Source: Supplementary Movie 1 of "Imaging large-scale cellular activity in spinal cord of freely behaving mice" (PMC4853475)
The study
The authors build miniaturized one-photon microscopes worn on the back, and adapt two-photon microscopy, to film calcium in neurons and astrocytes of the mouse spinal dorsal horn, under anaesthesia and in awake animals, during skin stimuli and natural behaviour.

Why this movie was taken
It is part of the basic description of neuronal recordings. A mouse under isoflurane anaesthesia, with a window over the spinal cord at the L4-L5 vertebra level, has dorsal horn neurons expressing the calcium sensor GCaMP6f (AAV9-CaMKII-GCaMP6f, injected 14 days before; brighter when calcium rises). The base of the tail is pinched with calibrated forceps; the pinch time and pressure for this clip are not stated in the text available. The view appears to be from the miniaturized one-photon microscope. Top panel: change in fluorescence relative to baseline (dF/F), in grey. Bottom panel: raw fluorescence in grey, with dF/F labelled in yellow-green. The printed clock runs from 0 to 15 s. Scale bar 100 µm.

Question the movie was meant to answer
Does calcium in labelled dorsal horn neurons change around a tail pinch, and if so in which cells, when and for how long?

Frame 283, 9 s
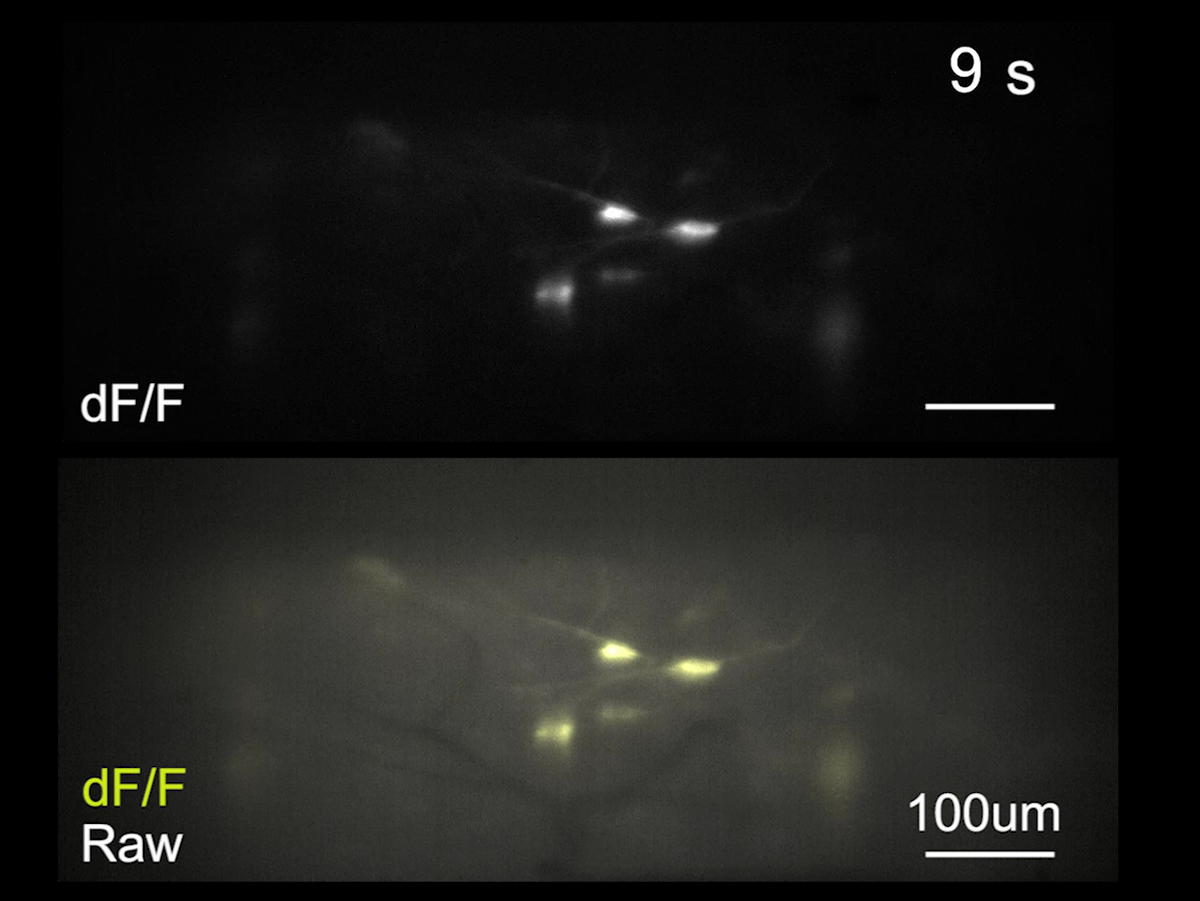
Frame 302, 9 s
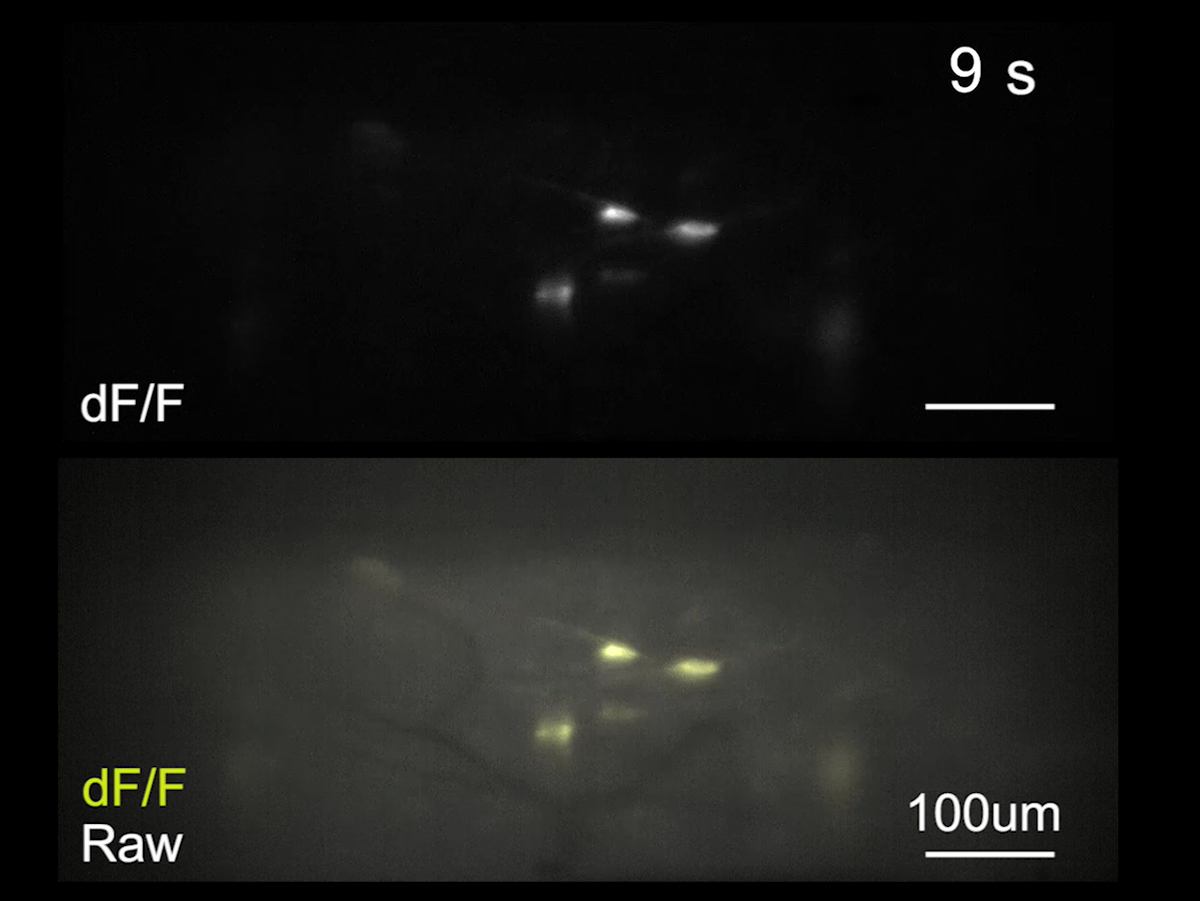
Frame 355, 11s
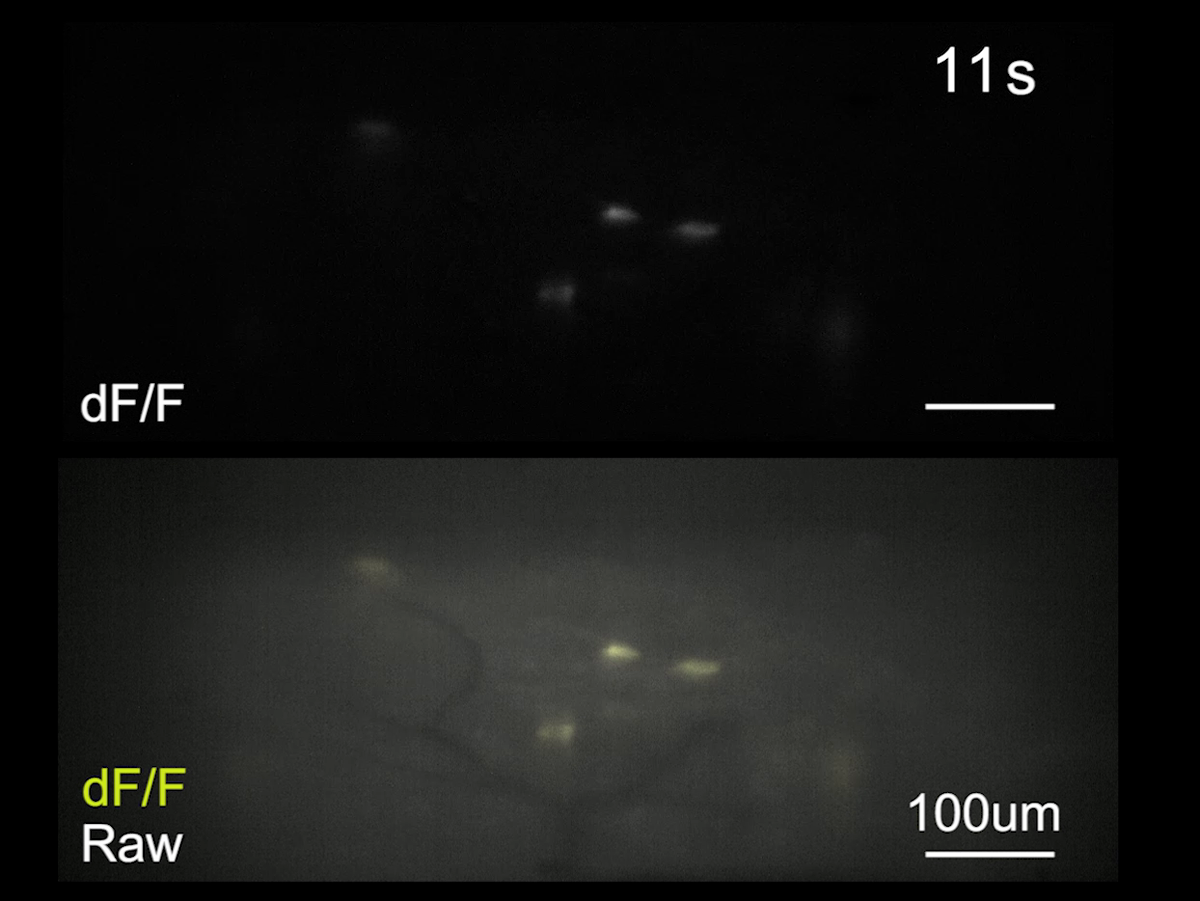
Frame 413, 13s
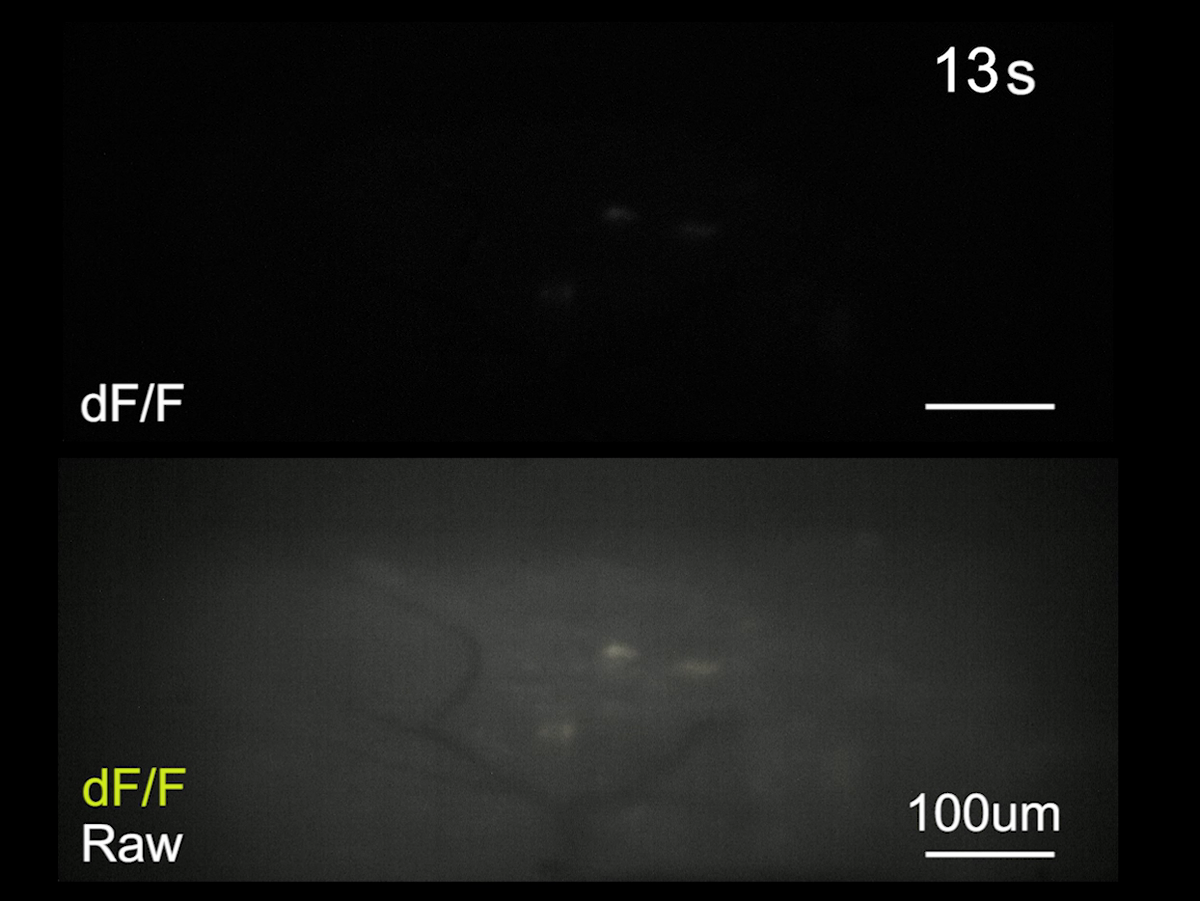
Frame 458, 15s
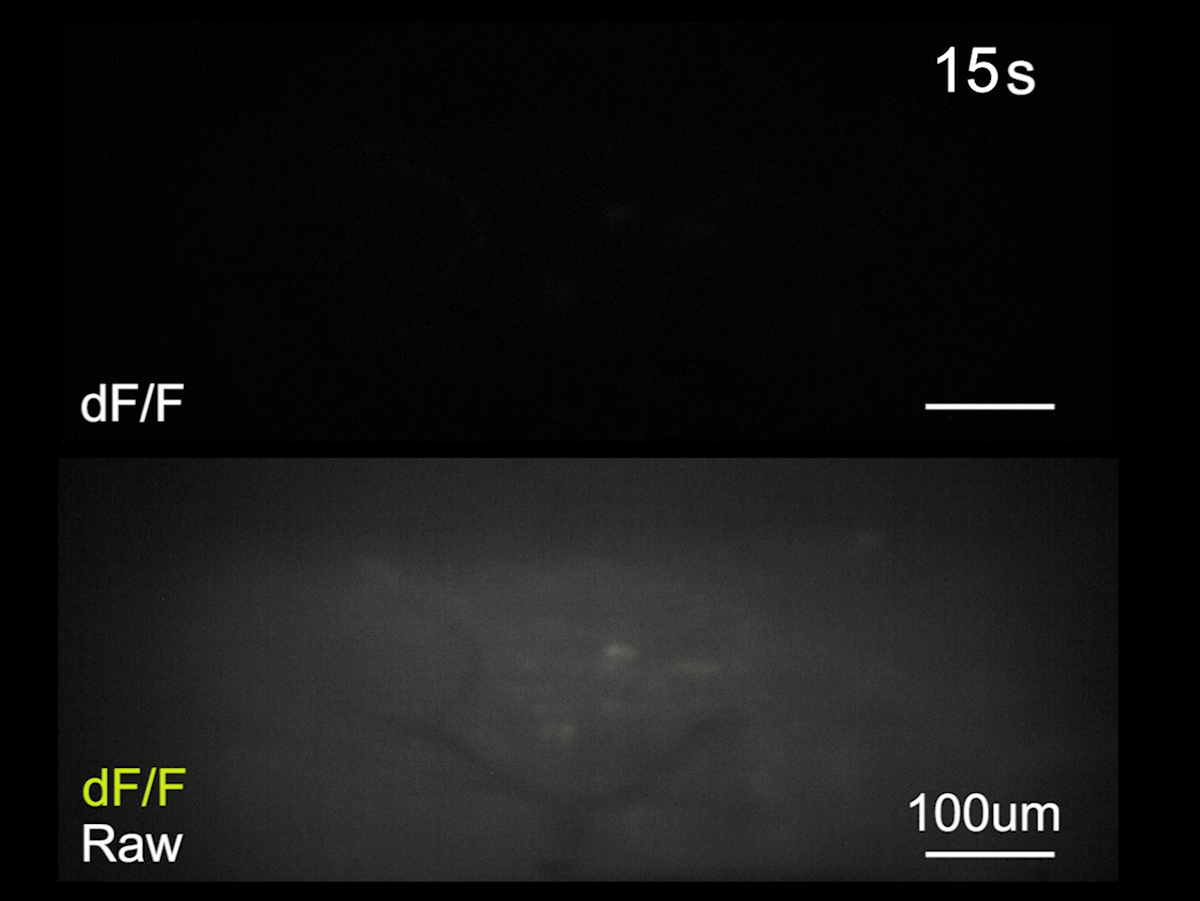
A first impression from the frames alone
A distant responder almost goes dark, then brightens again more than 2 s after the pinch label ends. Seen: the patch is barely visible at frame 327, returns as a smaller spot by frames 340 to 355, and is almost gone again by about frame 405. The core cells decline smoothly throughout. Earlier notes found that nearby vessel sharpness does not track the rise. Inference: this could be rebound firing after inhibition from the pinch is lifted, a spontaneous event, a response to tissue relaxation or release of the tail, or a second source overlapping the first. A delayed off-type event in one cell would be missed by averaging over the field.

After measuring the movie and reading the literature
One pinch-excited spot brightens again after release
In one recording, after a tail pinch ended, one of seven active spots followed in a mouse spinal cord brightened again in three brief steps over about three seconds while the others faded, which most resembles the lingering firing already known in some pain-related spinal neurons, although its cause was not tested.

What cannot be tested comes first. This is one trial without a pressure trace, so nothing here shows that the late event is caused by release, that it recurs, or that it is a single neuron.

What is seen is solid. In 1 of 7 traced sources, a spot at the upper left falls to near baseline by frame 327, then climbs to a peak at frame 356, a third to a half of its pinch level, and is gone by about frame 405. It is in the raw channel too. A scan of the whole field for upward steps after release places this spot first, second and third: frames 334-342, 349-357 and an earlier one, 287-295, missed by the first reader.

The early patch is two overlapping sources, and the late steps belong to the upper-left one, which is why the late spot looks smaller. That source was probably active during the pinch: its mean pinch map peaks within a pixel of the late spot. But its mid-pinch rise peaks about 13 micrometres away, so a separate late source is not excluded.

Other measurements temper the contrast with the neighbours. Core cell 3, the left blob and the lower-right source show small shoulders at similar times, and a vessel edge brightens slightly with the late step, about a fifth as much. Vessel drift stays under 0.2 pixel and its contrast is flat, so motion does not account for the spot.

A cell excited by the pinch that restarts in bouts looks most like intermittent after-discharge. That is inference, at about 50%. About one fifth of 61 lamina I neurons in a semi-intact mouse preparation fired for several seconds beyond a mechanical stimulus. Rebound from inhibition fits poorly, since slice rebound comes within roughly 0.1 s and this source was excited by the pinch. Residual force is the main rival, because the paper's averaged pressure trace for this field falls gradually. A spontaneous event depends on whether the paper's rate of 0.08 is per minute, as its figure says, or Hz, as its text says.

The paper shows this field in Fig. 3b but measures another cell, and the passages found describe no late neuronal return. Supplementary Fig. 6 shows responses outlasting the pinch. Movie 2 gave 0 of 55 sites, but is too short to count against it.

What remains new is one in vivo example of a known kind. It would matter only if many trials with recorded force tied it to release.

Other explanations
(a) Residual or staged pressure, tail movement or tissue relaxation driving this receptive field: ~0.22. For: the label is not a force trace; the averaged pinch trace of Fig. 3c falls gradually with wide spread; small shoulders in other sources at similar times. Against: no other source steps comparably. (b) Spontaneous event: ~0.13. The anaesthetised rate is 0.08, per minute in Fig. 3j but Hz in the text. Per minute, ~1% per cell in the 6.5 s after the label; in Hz, common. None at this site in ~2 s before the pinch, too short to measure a rate. (c) A different, late-active source on top of the upper-left one: ~0.10, raised because of the 17 px peak difference. (d) Rebound after inhibition: ~0.04. The source seems excited, not silenced; rebound latency in slices is ~40-120 ms. A period of hidden inhibition after the pinch is untested. (e) Artefact: ~0.01 as full cause; the vessel-edge change is real but five times smaller, and the raw channel shows the spot. Near-duplicate frame pairs 178, 190, 333, 432 do not explain it.

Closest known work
Nearest: PMC5214752 (opened by keyword). Semi-intact mouse cord; 48 of 61 lamina I neurons responded only during a von Frey stimulus, about one fifth showed EPSC and spike after-discharge outlasting it by several seconds. Same: superficial dorsal horn, mechanical stimulus, minority of cells, seconds. Different: ex vivo patch clamp. Left as new: only one in vivo calcium example, with a near-baseline gap before restart, in 1 of 7 sources on one trial. Others opened: PMC8490703, rebound in substantia gelatinosa slices, tens of ms, poor match. PMC4123881, in vivo calcium to a 3 s pinch, peak within 10 s only. PMC9440908, PMC8374708, PMC11723817, PMC7613464: keyword finds returned nothing on pinch after-discharge or offset; absence of a match is weak evidence. PMC10030868: same lab, tail pinch, nothing late in neurons in the passages found. PMC1403745: post-discharge to electrical stimulation.

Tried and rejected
Motion or focus as full cause (drift under 0.2 px, contrast flat, though a small vessel-edge change coincides); display scaling (raw channel shows the spot); frame duplication; field-wide event; a single off-event (three steps found); one moving patch (two fixed sources); rebound as lead idea. Repeat in Movie 2: none among 55 sites, clip too short. Process-to-patch continuity could not be confirmed: the process fades before the patch and leads toward the upper-left core cell.

